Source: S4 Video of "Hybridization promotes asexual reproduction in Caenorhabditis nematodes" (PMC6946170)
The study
The authors cross two sister species that each have separate females and males, C. nouraguensis and C. becei. They follow the offspring of the crosses in both directions and examine how the maternal and paternal genomes are passed on.

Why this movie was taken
It is part of the basic description of embryonic development in the crosses. It shows embryos from C. nouraguensis females (strain JU1825) mated to C. becei males (strain QG711). Companion movies show embryos from matings within each species and from the reciprocal cross. Gravid females were cut open, and the embryos were moved to fresh buffer and mounted on a 2% agarose pad under a sealed coverslip. Imaging is DIC (transmitted light, 60x oil lens) with no fluorescent marker; grey levels show optical relief, not a labelled molecule. Single panel with several embryos in view. Z-stacks were taken every 3 min for 10 h, which fits the 201 frames. No clock or scale bar is visible in the frames supplied.

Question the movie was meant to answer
How do embryos from this cross develop over time, and what do their cells, membranes and nuclei look like?

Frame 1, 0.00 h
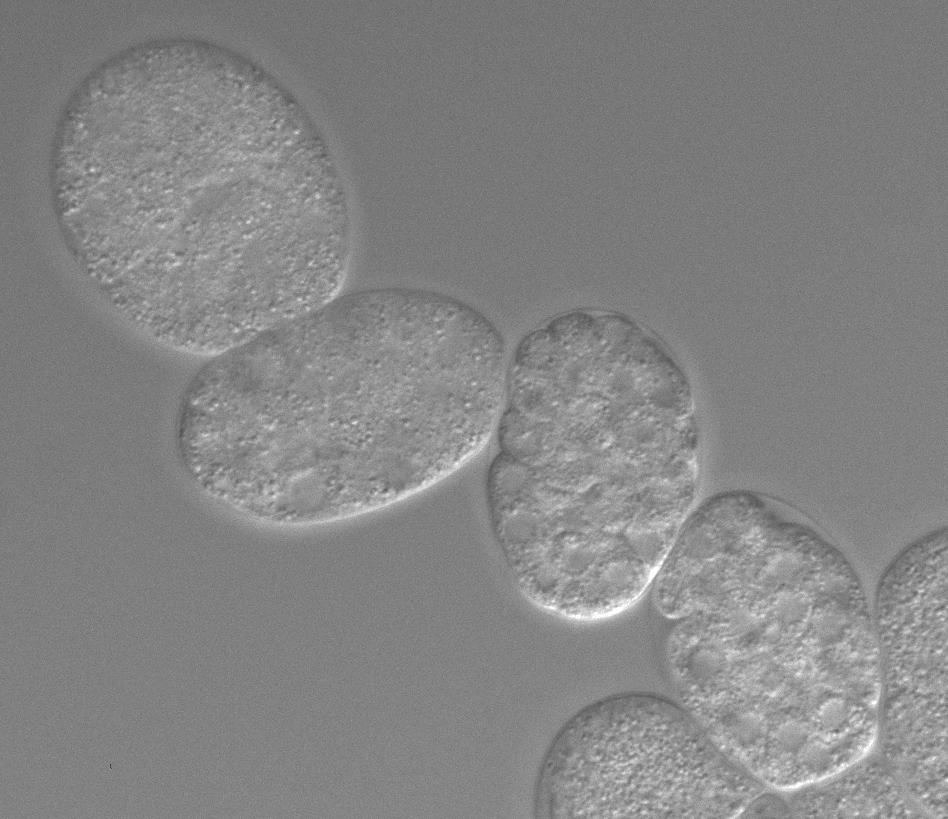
These are hybrid *Caenorhabditis* embryos: *C. nouraguensis* eggs fertilized by *C. becei* sperm. Normally, sperm entry triggers completion of maternal meiosis and construction of a stiff eggshell with an inner permeability barrier (PMC5603424). Maternal and paternal chromosomes then join a shared spindle, whose poles are organized by sperm-supplied centrioles, and rapid cleavages divide the yolky cytoplasm into cells with one nucleus each. The cross tests whether these steps, and later morphogenesis, work with genomes and gamete components from two species.

The embryos start at different stages or in different conditions. The two central embryos are clearly multicellular: their surfaces are scalloped by cell outlines, and many smooth discs, nuclei that exclude yolk granules, lie throughout. One has a deep surface notch and has pulled away from a thin envelope at one side, showing that a covering is present. The neighbouring oval embryo holds a few faint clear areas, probably nuclei, without convincing boundaries between them. The broad embryo at the end of the chain has uniformly granular cytoplasm with a vague elongated clear zone, possibly a spindle or nuclear region. Two more embryos, cut off by the field edge, are granular with no nucleus or border in view. Matings within each species also leave some granular embryos arrested near the one-cell stage after dissection and mounting, so such embryos need not be hybrid failures. The broad one's rounder profile may reflect swelling or coverslip flattening through a weak shell, but one frame cannot settle this.

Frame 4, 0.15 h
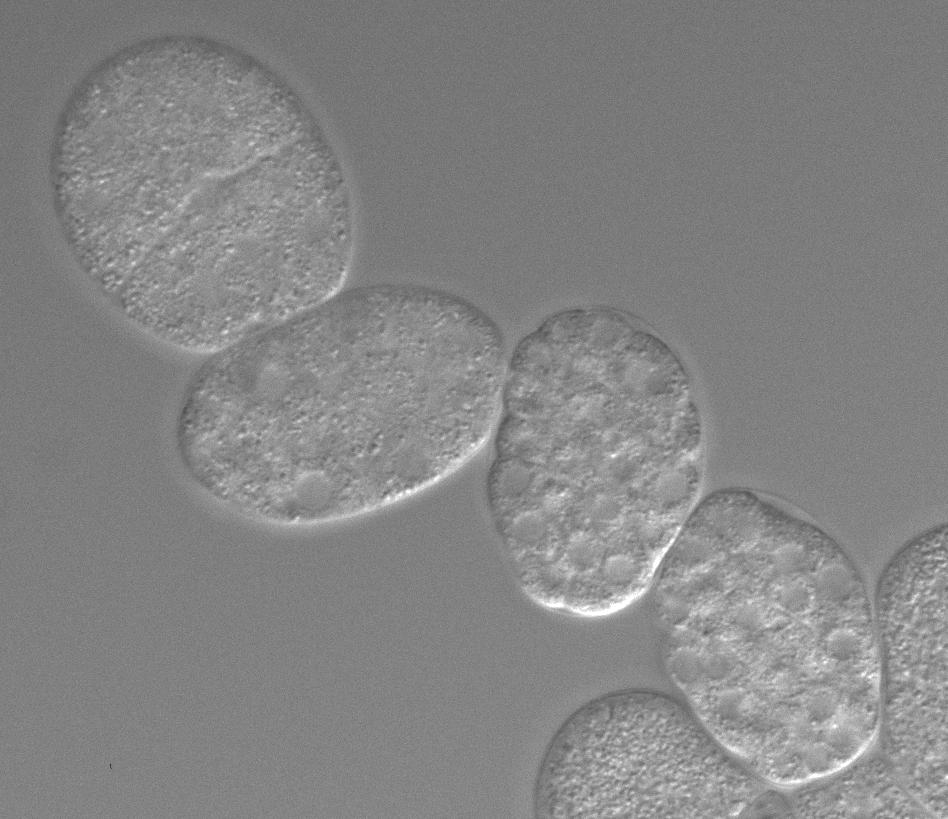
The broad embryo gains a visible partition across its cytoplasm, probably the end of an early cleavage. A diagonal line that first runs from one flank to about the middle, along the earlier clear zone, reaches most of the way to the other flank at 0.10 h and nearly spans the embryo by 0.15 h. That makes failure to divide from the start unlikely and argues against a spindle lying along that zone, since a furrow normally cuts across the spindle. In *C. elegans*, an actomyosin ring pulls the furrow inward after chromosomes separate, often faster on one side. The advance of this line would fit such a one-sided furrow, but a tilted, existing boundary coming into focus would look the same.

The neighbouring oval embryo shows two clearer nuclei toward one end, one of them more sharply defined, still without convincing boundaries. They may be swelling by nuclear import in interphase, or entering focus.

In the multicellular embryos, the nuclear pattern keeps changing, consistent with asynchronous cell cycles and cell movement. The notched one loses its rounded lobe in the last three minutes, suggesting that surface cells have shifted or relaxed; this alone does not show organized morphogenesis.

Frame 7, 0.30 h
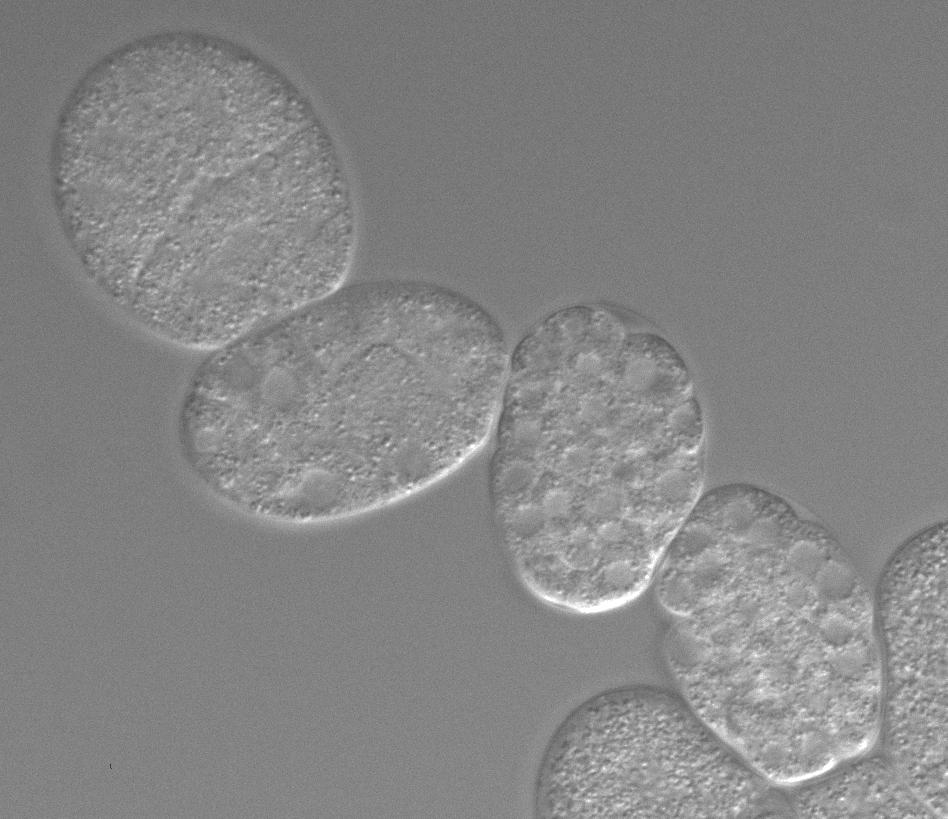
The broad embryo now appears to hold at least two cells: its diagonal boundary persists and nearly spans the cytoplasm, making a passing focus effect less likely. By the last frame this interface is slightly kinked, perhaps because tension differs between the neighbouring cells.

The oval embryo also shows evidence of partitioning. A short, sharp border appears between its end cells at 0.25 h and stays, and a faint line in its middle becomes a curved boundary by 0.30 h, beside nuclei that remain distinct. These could be new divisions or existing cell borders entering focus; I see no furrow moving inward.

In the multicellular embryos, surface cells are reshaping within minutes. The lower one re-forms its indentation at 0.20–0.25 h, so the earlier lobe loss was temporary, and a second cleft outlines a bulging cell on its opposite flank. Its neighbour develops a notch beneath the envelope. Mitotic rounding or local actomyosin contraction could produce these changes, but without visible spindles neither is established, nor is coordinated morphogenesis.

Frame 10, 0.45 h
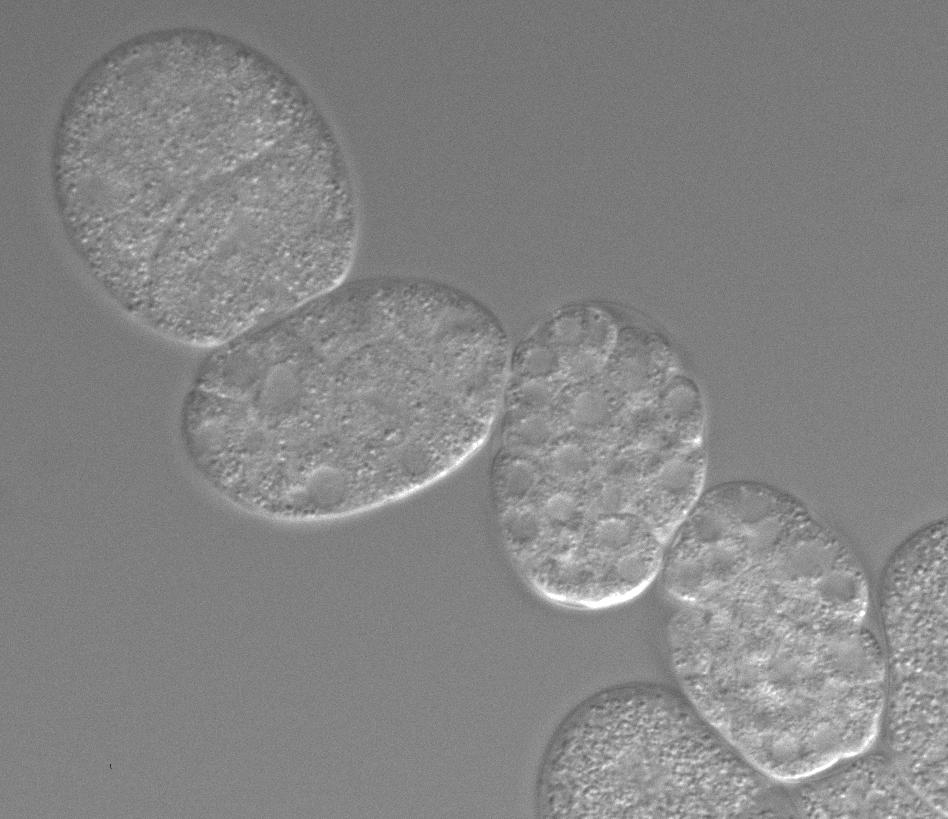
The cells of the lower multicellular embryo are separating into two bulging groups, as surface clefts now face each other across its middle. The older cleft persists throughout, while the opposite one sharpens at 0.40–0.45 h. Cortical contraction or rounding around division could produce this waist; embryos from *C. nouraguensis* matings that go on to develop also bulge and gap between cells during cleavage, so it need not mean weak adhesion. Just below the older cleft, a nucleus distinct at 0.35 h is lost by 0.40 h. Nuclear envelope breakdown before mitosis is possible, but so is movement out of focus, since no spindle is seen.

In the neighbouring multicellular embryo, many nuclei become larger and clearer, consistent with interphase growth, and a surface cell at one end acquires a sharp rounded border.

In the broad embryo, the cell interface bends into a smooth arc as one cell bulges into the other, probably because the bulging cell has higher cortical tension or pressure.

The oval embryo keeps its curved boundary and intact nuclei, one apparently enlarged, with no new furrow, suggesting interphase.

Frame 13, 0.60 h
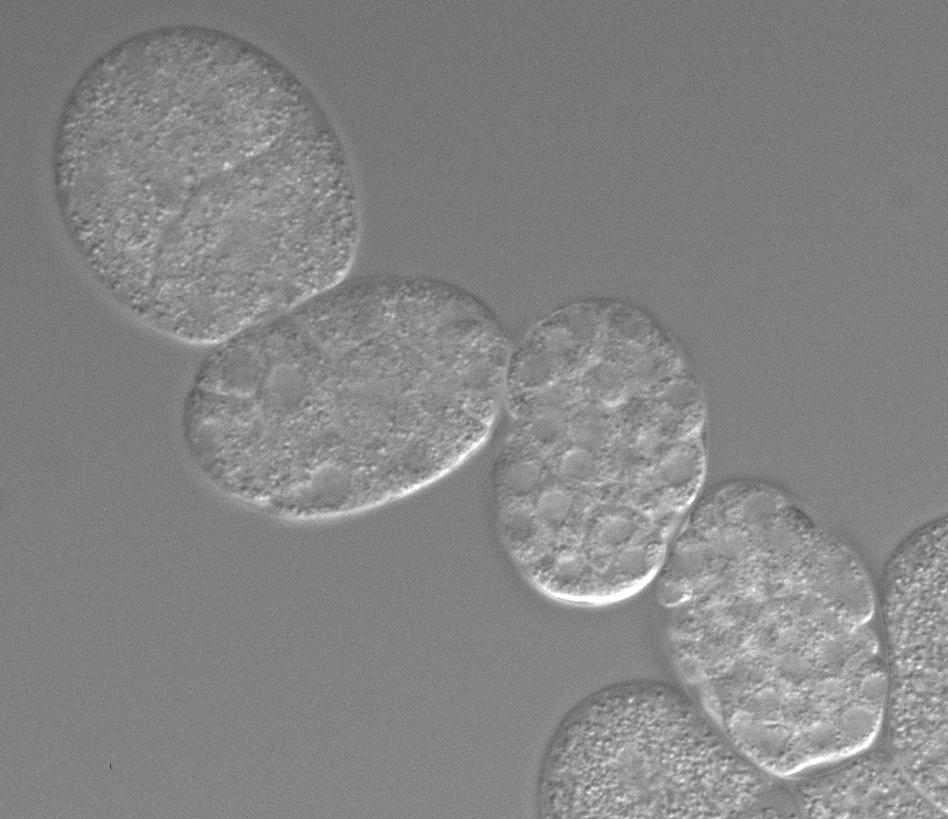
The cells of the lower multicellular embryo keep changing how they pack against one another, and the waist they formed is relaxing. The cleft beside the neighbouring large embryo opens into a wide gap at 0.50 h, then fills from 0.55 h as cells bulge into it, leaving only shallow notches by 0.60 h. The embryo was therefore not splitting into two lasting groups, as my last note suggested. Reversal within minutes fits cells rounding and flattening as they cycle, or pulsing cortical contraction, though cells moving through the focal plane could contribute.

In the other multicellular embryo, a surface cell bulges under the envelope at 0.50 h, and that end is smooth again by 0.60 h, so this too is transient. Many nuclei stay intact.

Borders sharpen around the nuclei at one end of the oval embryo, strengthening the case that it is cellularized. Its persistent nuclei suggest continuing interphase. The broad embryo keeps its interface, now more kinked, with no clear new division.

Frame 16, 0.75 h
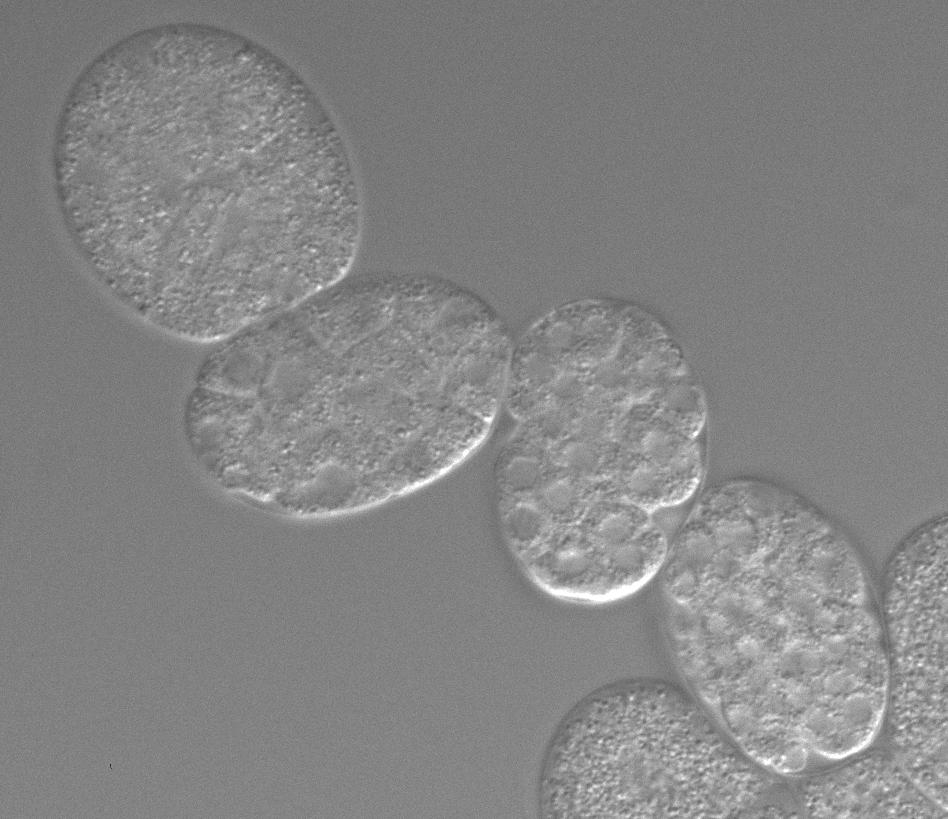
The multicellular embryos keep loosening and repacking their surface cells, now at different sites. In the upper one, a fluid-filled gap opens under the envelope by 0.65 h and deepens through 0.75 h, setting off a rounded group of cells that still have clear nuclei. In the lower one, the shoulder bulges as a lobe at 0.65 h, its boundary shifts inward at 0.70 h, and the contour is smooth again at 0.75 h, while a new cleft at the far tip isolates a small rounded cell or fragment. Such local, reversible shape changes do not amount to organized morphogenesis. They resemble the rounding and repacking of cleaving *C. nouraguensis* embryos, so they do not by themselves show a hybrid adhesion fault.

In the oval embryo, one large nucleus blurs while its neighbour stays sharp, so it may be approaching mitosis or leaving focus.

The broad embryo keeps its kinked interface, though it is harder to pick out among the granules. From about 0.65 h a second line runs beside it within one cell, flanking an elongated granule-poor zone. This could be new membrane, a spindle region or the edge of a tilted border; no second division can be claimed from it.

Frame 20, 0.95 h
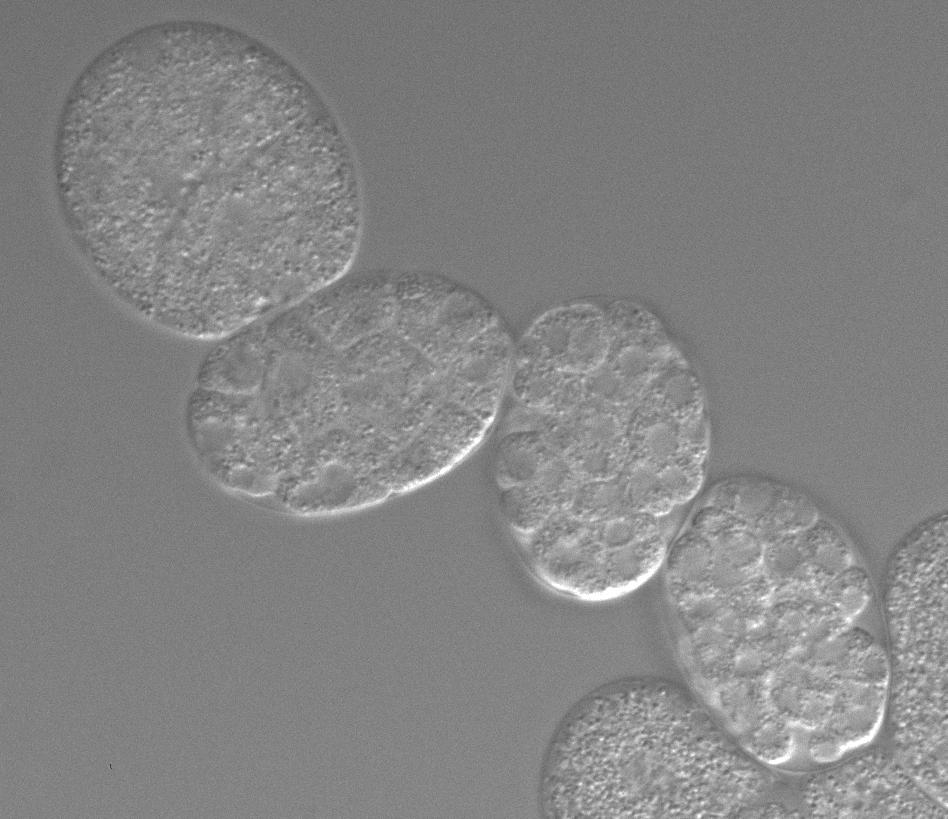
The multicellular embryos are still reshaping at their surfaces, most strongly in the lower one. Its flank cells round into separate bulges from about 0.85 h, and by 0.95 h a deep cleft cuts in between them. At the tip, fluid opens beneath the envelope as the cells draw back at 0.90–0.95 h. Many nuclei stay intact, so mitotic rounding alone is unlikely to explain this and cortical contraction probably contributes; whether adhesion is also weak cannot be read from shape. In its neighbour, the gap on one flank narrows late to a shallow notch while cells on the opposite flank round up, again reversible and uncoordinated.

In the oval embryo, borders now enclose a central cell with an elongated clear zone, strengthening the evidence for cellularization. The zone could be a spindle or a nucleus. The blurred nucleus noted earlier is still present, so its change did not signal imminent mitosis.

The broad embryo still shows one long, kinked interface, with the second line beside it and a faint clear area nearby, probably a nucleus. The interface has now lasted most of an hour, which supports a real partition over a passing focus effect.

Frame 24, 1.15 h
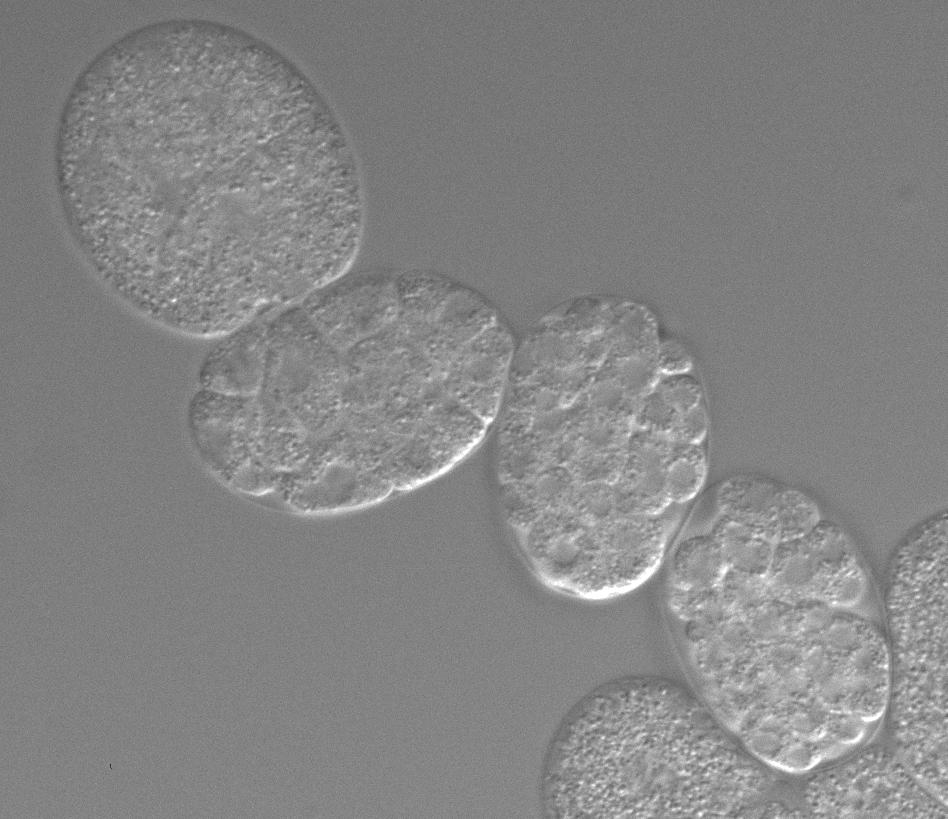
The surface cells of the multicellular embryos are still pulling apart and repacking, now along longer cell interfaces. In the upper one, a long straight cleft opens at 1.05–1.10 h between a flank row of cells and the interior. By 1.15 h it has given way to a row of small rounded cells, one bulging at the shoulder, while the opposite flank, lobed at 0.95 h, has smoothed. Contraction or division of the flank cells could open such a cleft, and a shift in depth could hide part of it.

In the lower embryo, cells refill the space at the far tip by about 1.05 h, and a waist returns as a second cleft faces the persistent flank one. Cells at the near end round up beside a widening fluid gap. Many nuclei stay intact, so synchronous mitosis is unlikely.

The oval embryo keeps its cell borders, and its elongated clear zone persists for 12 minutes, favouring a nucleus over a spindle. The broad embryo's interface weakens to a short kinked segment; retraction of the membrane or focus could explain this.

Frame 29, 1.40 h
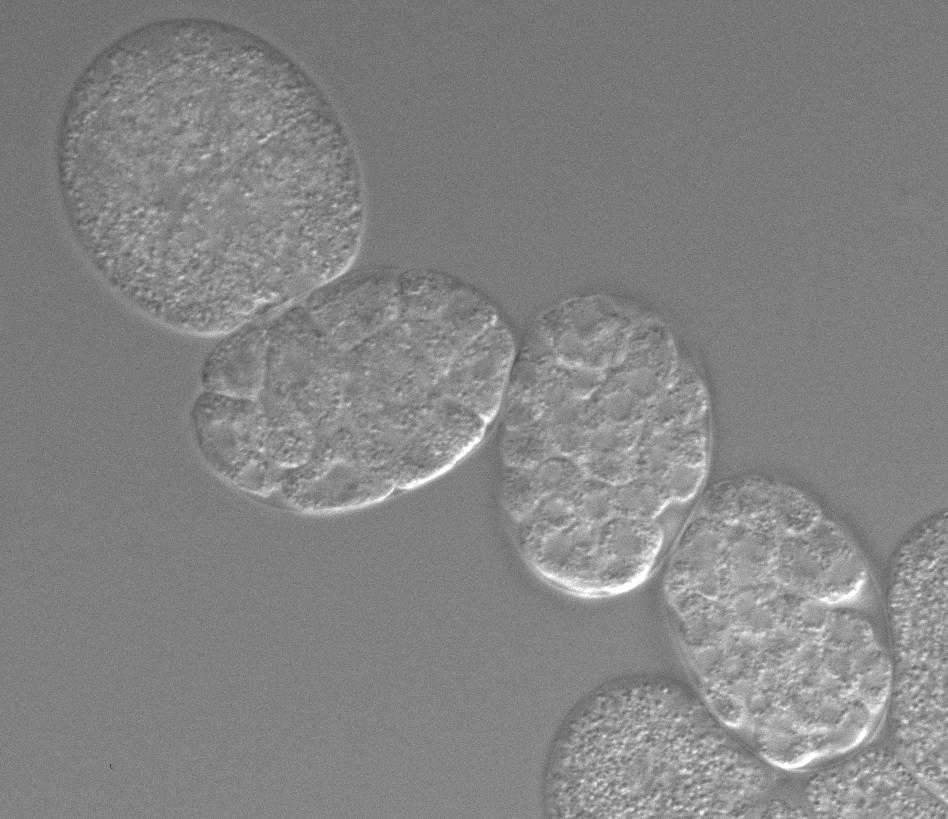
The multicellular embryos are repacking into smoother contours, though each keeps one persistent cleft. In the upper one, the row of small rounded flank cells seen at 1.15 h flattens back into the mass by about 1.30 h, so that separation was also temporary. The cleft below them persists, and the end lobe beyond it now shows two rounded cells, each with a clear nucleus, where one nucleus was distinct before. A division is possible, but no spindle or furrow is seen, so a cell moving into focus is equally likely.

In the lower embryo, a cap of cells bulges off the near end at 1.20–1.30 h, then settles back by 1.40 h, while the flank cleft widens into a fluid-filled wedge. Cleaving *C. nouraguensis* embryos also push surface cells out and take them back within minutes, so only the lasting flank wedge hints at a contact that fails to re-form.

In the oval embryo, a rounded, granular cell or fragment becomes distinct beside the end cells from about 1.25 h. The broad embryo shows only faint traces of its interface and no new division, leaving its partition uncertain.

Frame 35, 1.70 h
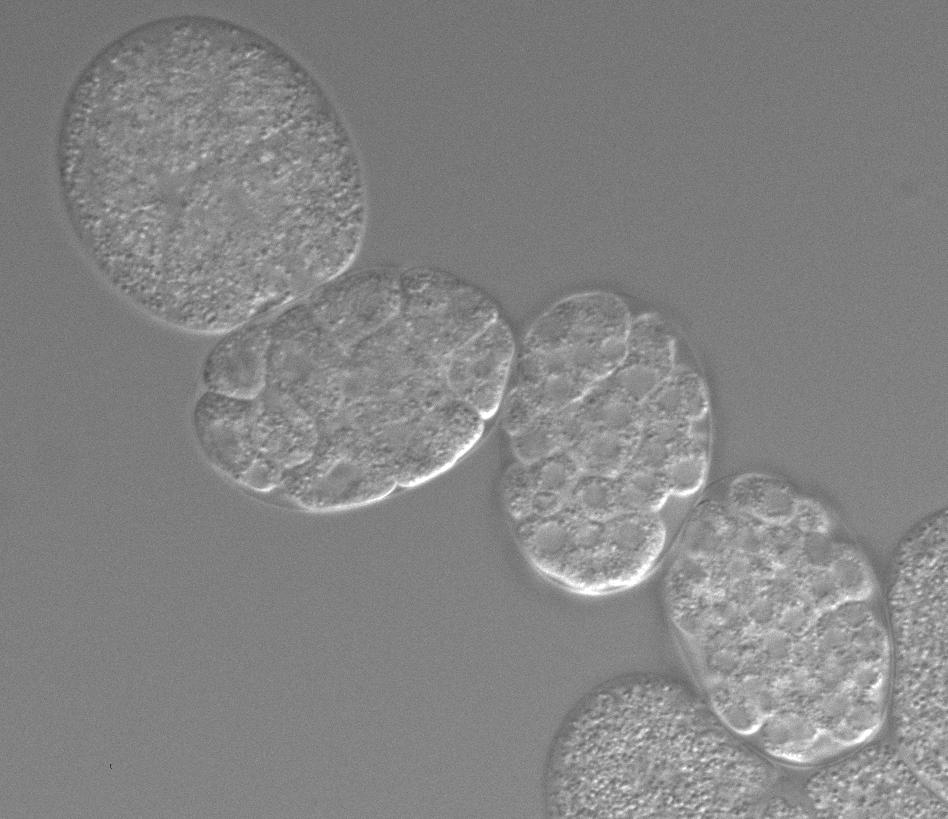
The multicellular embryos are sorting into rounded cells and clusters, with tighter contacts in some places and new separations in others. In the lower one, a granular cell protrudes at the near end by 1.45 h, and a boundary undercuts that end by 1.55 h. By 1.70 h it stands out as two rounded bodies, the larger holding a clear nucleus. Meanwhile the flank wedge fills with bulging cells and narrows to a seam, so the contact I described as failing can re-form.

In the upper embryo, a diagonal seam appears by 1.55 h and sets off an end cluster, while the opposite lobe stays demarcated by its cleft and the flank becomes scalloped. Each end group shows several intact nuclei without clear borders between them; they could be multinucleate, or their membranes may lie outside this plane. What drives the rounding, cortical tension, division or reduced adhesion, is not visible here.

The oval embryo's end cell beside its neighbour gains a distinct border and nucleus, again favouring cellularization. The broad embryo's diagonal interface returns briefly around 1.45–1.50 h, then fades until it no longer stands out from the granules at 1.70 h, with no new division.

